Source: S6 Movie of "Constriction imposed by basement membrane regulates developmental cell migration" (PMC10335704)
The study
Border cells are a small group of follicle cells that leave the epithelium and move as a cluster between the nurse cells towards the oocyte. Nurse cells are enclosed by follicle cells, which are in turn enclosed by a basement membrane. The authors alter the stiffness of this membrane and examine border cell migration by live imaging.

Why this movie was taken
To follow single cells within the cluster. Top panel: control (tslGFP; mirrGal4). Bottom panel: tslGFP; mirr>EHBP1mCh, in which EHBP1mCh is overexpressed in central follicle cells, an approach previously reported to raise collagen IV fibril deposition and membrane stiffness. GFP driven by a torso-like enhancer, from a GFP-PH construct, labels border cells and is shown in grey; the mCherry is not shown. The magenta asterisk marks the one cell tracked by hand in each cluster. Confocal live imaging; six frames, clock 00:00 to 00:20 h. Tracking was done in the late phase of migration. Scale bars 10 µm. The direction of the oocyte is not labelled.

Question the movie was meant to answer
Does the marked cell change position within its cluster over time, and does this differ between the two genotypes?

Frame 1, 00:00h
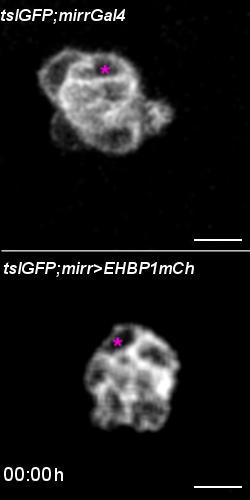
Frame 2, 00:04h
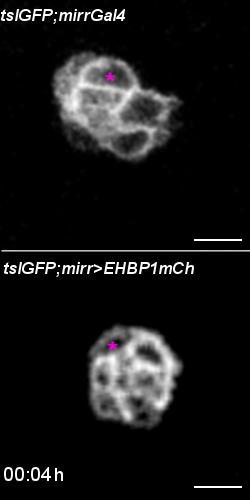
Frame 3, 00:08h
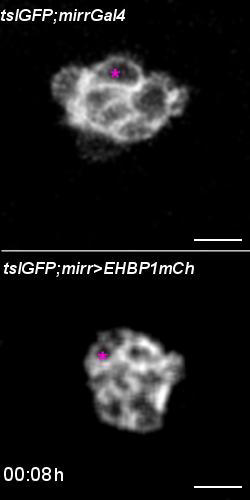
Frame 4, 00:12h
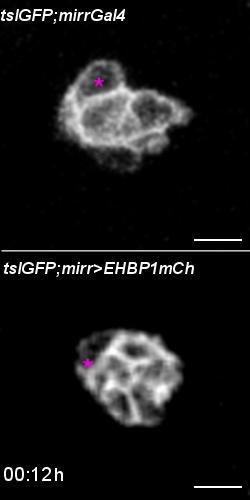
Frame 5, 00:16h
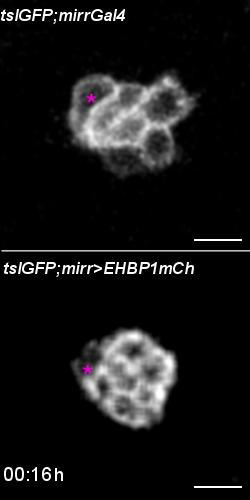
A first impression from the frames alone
Control rim cells may turn in relay rather than together: the dim cell moves first, the marked cell later. Around the cluster's approximate centre, the dim cell beneath the group turns roughly 40-45° between 00:04 and 00:12 and only modestly afterwards. The marked cell barely turns until 00:08, then turns most between 00:08 and 00:20. Both go in the same sense. A rigidly rotating cluster would turn all its cells at once, so the offset fits a moving zone of sliding, with one cell releasing or pulling before the next. This is inference. One possible cause is that adhesion to the polar cells or grip on nurse cells is renewed cell by cell. If so, tracking one cell per cluster would time the turning differently depending on the cell chosen, which bears directly on the genotype comparison.

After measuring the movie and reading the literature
Cells in one turning cluster turn unequally
In one control border cell cluster a dim cell completed its turn some minutes before the hand-marked cell, but other cells showed no clear order, and unseen tilt or ordinary place-swapping explains this as well as a cell-by-cell relay.

The film cannot test the proposed cause of a relay, and has no depth with which to remove tilt. Everything below concerns one control cluster and five cells.

Border cells often tumble late in migration, and the authors scored this by following one cell per cluster. The first reader saw a dim cell turn before the marked cell and proposed a relay.

The numbers in the observation largely hold. The dim cell turns about 48° between 00:04 and 00:12 and then almost stops, while the marked cell turns about 70° afterwards. Half-turn comes at about 8 min in the dim cell and 14 min in the marked cell, in that order in 96-100% of error simulations, or 88-99% with large error on the dim cell. This went against my first reading, in which I stressed only the weak early lead. The lead itself depends on the chosen centre (6 to 38°), and if both cells shared one time course a gap this large would arise by error in 9-17% of simulations for three of four centres. I therefore call the observation partly confirmed: an offset in one pair, with a partly hidden cell.

The relay is another matter. The half-turn times of the other two cells followed throughout overlap both. Four of five cells step together between 00:08 and 00:12 about the cluster centre. No order round the rim emerges.

The marked cell turns more than 3 of 3 other cells followed throughout: 103° against 44-58° about the silhouette centroid. This weakens about other centres, to 83° against 46-65° or 102° against 10-92°, and a fifth cell matched it over the first 12 min. A flat rigid disc is excluded. A rigid body about a wandering 3D axis fits, but so did 10 of 10 simulated out-of-phase clusters. Tilt and sliding remain unseparated; the marked cell's late crescent shape hints at sliding.

Both are ordinary. Full 3D tracking has shown border cells sliding over polar cells and exchanging neighbours, and that 2D views are limited (PMC5382290). The source paper's Fig 3 plots yes/no rotation, no angles; Figs 2 and 7 and S7 add nothing on single cells. Two other movies could not test the point.

What remains is a caution for this one cluster: the tracked cell's path need not equal the turning of its neighbours. A yes/no score is less exposed to that than a speed, and the genotype comparison is not overturned. I put the relay at about 6%.

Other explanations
1. Cell-by-cell relay (about 6%). For: half-turn of the dim cell precedes that of the marked cell. Against: the half-turn times of the other two cells overlap both (right-hand cell 3-15 min, lower cell 7-17 min, 90% ranges about the silhouette centroid), 4 of 5 cells step together at 00:08-00:12, a shared time course is not excluded for 3 of 4 centres, n = 1 cluster.
2. Neighbour exchange by one cell (about 35%, part of the best account). For: the marked cell turns most; crescent profile at 00:16-00:20. Against: rigid 3D turning also fits.
3. Rigid 3D turning with a changing axis (about 40%, part of the best account). For; the dim profile lies at another depth or is less exposed. Against: the axis must swing close to the image plane; cell outlines change strongly.
4. Measurement error on the dim cell makes the offset (about 20%). For: checks. Against: order survives 12 px error in 88% or more.
5. Dim profile is not one cell throughout (about 10%): steps of 16-25 px in the first three intervals, about half a cell width.
These overlap and do not sum to 100%.

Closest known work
PMC5382290 (opened; Nat Commun 2017) is nearest. Same: all border cells tracked in 3D; running, rotating and intermediate modes; short bursts of speed in single cells; polar cells rotate with the cluster while single border cells can slide over them and exchange neighbours. It says many of these behaviours are difficult or impossible to characterise in 2D. Differs: no ordered delay between cells in the passages read. Left as new: only the idea of an ordered delay, which this film does not establish.
PMC10335704 (source, opened): one cell per cluster, yes/no rotation.
PMC13128136 (opened): searched for rotation, tumbling and exchange, no match.
PMC4395426 (abstract opening only): model of border cell migration.
PMC6731590 (abstract opening only): asynchrony between whole clusters in the fly eye, not between cells of one cluster.

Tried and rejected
Threshold outlining of the dim cell as a tracker (merges with neighbours). Flat rigid rotation. Fixed tilted axis (poor fit). Unconstrained 3D fit (implausible 109° step). Whole-image registration as a measure of cluster turning: about 56° in the control, 36-44° in EHBP1, against 109° and 67° for the asterisks. It recovers imposed turns, but on real pairs it jumps between -72 and +68° in the inner zone and between -20 and +8° for frames 1-2, and a deforming outline probably biases it low, so no claim now rests on it. S5 control: its marked cell turns most in the first step (46, 23, 16, 16, -2°), one cell only, no order. S4: cells not resolved.

